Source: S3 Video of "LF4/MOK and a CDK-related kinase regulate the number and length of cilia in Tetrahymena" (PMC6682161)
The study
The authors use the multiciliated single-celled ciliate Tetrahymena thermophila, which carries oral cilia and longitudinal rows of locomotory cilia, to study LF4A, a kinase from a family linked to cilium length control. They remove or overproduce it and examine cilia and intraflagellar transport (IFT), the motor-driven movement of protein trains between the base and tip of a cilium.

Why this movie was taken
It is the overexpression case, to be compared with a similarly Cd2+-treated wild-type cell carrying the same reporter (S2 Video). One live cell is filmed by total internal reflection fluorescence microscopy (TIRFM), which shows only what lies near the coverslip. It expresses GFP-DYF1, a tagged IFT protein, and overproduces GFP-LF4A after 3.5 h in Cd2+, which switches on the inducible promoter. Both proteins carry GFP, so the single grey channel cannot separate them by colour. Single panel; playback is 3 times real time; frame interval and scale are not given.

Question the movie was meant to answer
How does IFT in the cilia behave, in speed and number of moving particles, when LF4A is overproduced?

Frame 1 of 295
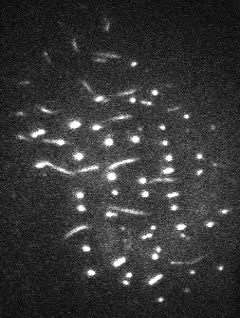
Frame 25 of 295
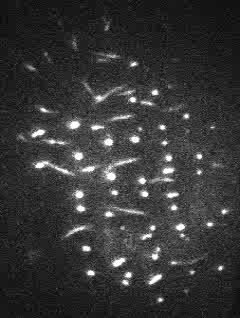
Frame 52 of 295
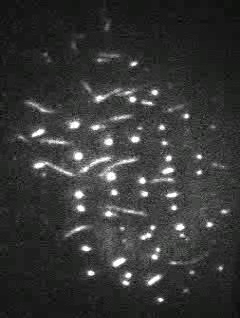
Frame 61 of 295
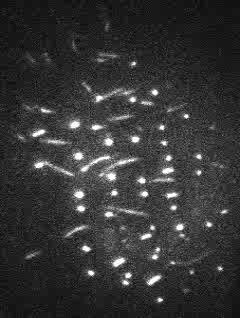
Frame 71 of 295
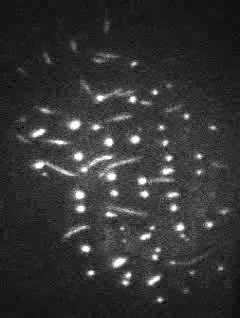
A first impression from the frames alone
A large, broad GFP cargo crosses the same short cilium twice, in the same direction, with a long gap between. A bright patch begins at the inner end in the first frames and reaches the outer end by about 35. A similar patch builds at the inner end from about 222 and crosses by about 267, while the shaft holds its line. Both patches are broader and brighter than the particles in the central-left cilium. Inference: cargo may collect at one end until released as a cluster, which would make traffic bursty. If the inner end is the tip, this would be a tip-held store released in a retrograde burst.

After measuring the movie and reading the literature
Bright cargo crosses one cilium twice, one way
In one cilium of one cell making too much LF4A, a patch of green-tagged protein twice crept away from the inner end and then sped up along the shaft in the same direction, much as clumps held near the cilium tip do in the ordinary cell, though which end of this cilium is the tip could not be proved.

First, what could not be shown. There is no tip marker, only one colour, no height image, and two events in one cilium. Direction, molecular identity and any link to LF4A are therefore untested.

The motion itself is real. In 1 of 10 lying cilia sampled in this cell, a bright patch moves from the inner to the outer end at the start of the film, and another does so from about frame 220 to 268, 11 and about 18 times the noise; no comparable patch appears in between. Both start slowly and finish at about 0.7 pixels per frame as a narrow train.

'Large and broad' survives only in part. Event 2 has the highest peak excess measured in the cell (798). Event 1 (464) is close to a train in the neighbouring cilium (434) and below a slow particle in a third cilium (556). A clipping-aware fit does rank both patches above the neighbour's trains (1100-1400 against 641-990), but their width, 4.3-4.9 pixels against 3.9-4.5, hardly differs. Event 2 also coincides with the inner end of the shaft lighting up and the shaft flattening before it pivots, so height may add to its brightness. Event 1 shows no such shift, so a rolling bend does not explain both.

The likeliest biology is material held near the tip setting off for the base. In the wild-type movie 6 of 8 base-directed tracks start slowly and accelerate; 2 of 8 slow down. The paper's Fig 2H shows a bright wild-type tip band leaving as a bright track, and Fig 2H' bright patches near the tip. But the evidence that the inner end is the tip is thin: a base-like spot sits on the left in 4 of 9 other cilia, on the right in none, and on neither side in 5 and in the target itself. The neighbour's trains, going the opposite way, also accelerate, and the target's outer end is the one that later lifts away. Anterograde departure keeps about 0.3; tip departure about 0.6.

The source paper plots tip bands and releases without discussing cluster size or bursts in the passages read. The nearest paper opened, on Chlamydomonas, already describes pile-up, mixing and stochastic retrograde departure at the tip. What remains new is two measured crossings of one cilium. The first reader's refutation test is partly met: wild-type cilia make the same kind of release, and sizes cannot be compared between files because display scaling is unknown. Counting departures and their size across many cells with a base marker would settle it.

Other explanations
1. Anterograde departure of one or more close trains, right end = base: about 0.3. For: arc trains also accelerate after a pause; the left end swings late; the right end lies on a row of spots. Against: 0 of 9 other cilia have a base-like spot on the right; tip-departure look-alikes in wild type.
2. Height change or bend as the sole cause of both events: about 0.07; as a contributor to event 2: likely. For: shaft end lights up, shaft flattens then pivots. Against: no shift above about 1 px in event 1; both finish as narrow diagonals at train speed. No height-resolved image exists.
3. Clipping and video compression: explain much of the apparent width, not the motion.
4. GFP-LF4A clump rather than DYF1: not separable in one colour. The paper shows LF4A can ride with IFT (S2 Fig B), and active GFP-LF4A gathers at bases, not tips.

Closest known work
Nearest opened: PMC5662288 (passages): Chlamydomonas trains pile up at the tip, mix, dwell, and depart stochastically as retrograde trains. Same: a tip store feeding retrograde departures. Differs: alga; trains split into smaller ones; the authors saw no acceleration near turnaround zones but cite C. elegans work that did.
PMC6682161 (source, opened): same reporter, tip band and release plotted, not discussed.
PMC5451262 (passages): trains queue at the base before release; includes Tetrahymena GFP-Dyf1; supports rival 1 as ordinary.
PMC5331336 (passages): C. elegans IFT dynein slows near the base and pauses.
PMC8500422, PMC11412320 (abstracts only): related kinases and tip turnaround.
PMC7017341 (passages): only cites the 2013 avalanche-like ciliary paper, which could not be opened.
Left as new: only two measured crossings of one cilium under LF4A overexpression.

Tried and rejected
Gaussian axial fits on a fixed background failed in the broad phase. Direction from speed or acceleration: not decisive, both directions match. Base from which end swings: pivot is near the middle. My earlier statement that most other cilia have a left base spot: withdrawn, it is 4 of 9. My earlier statement that no equally bright wild-type patch was found: withdrawn as a comparison; display scaling differs between files, raw wild-type peak excess reaches 552 against 464 for event 1, and one wild-type point gave a cross-section area of 1395, within the target's range, though at 7.5 px wide it may include the neighbouring row (w8). Micrometre units: scale and frame interval not given. No census of every cilium.

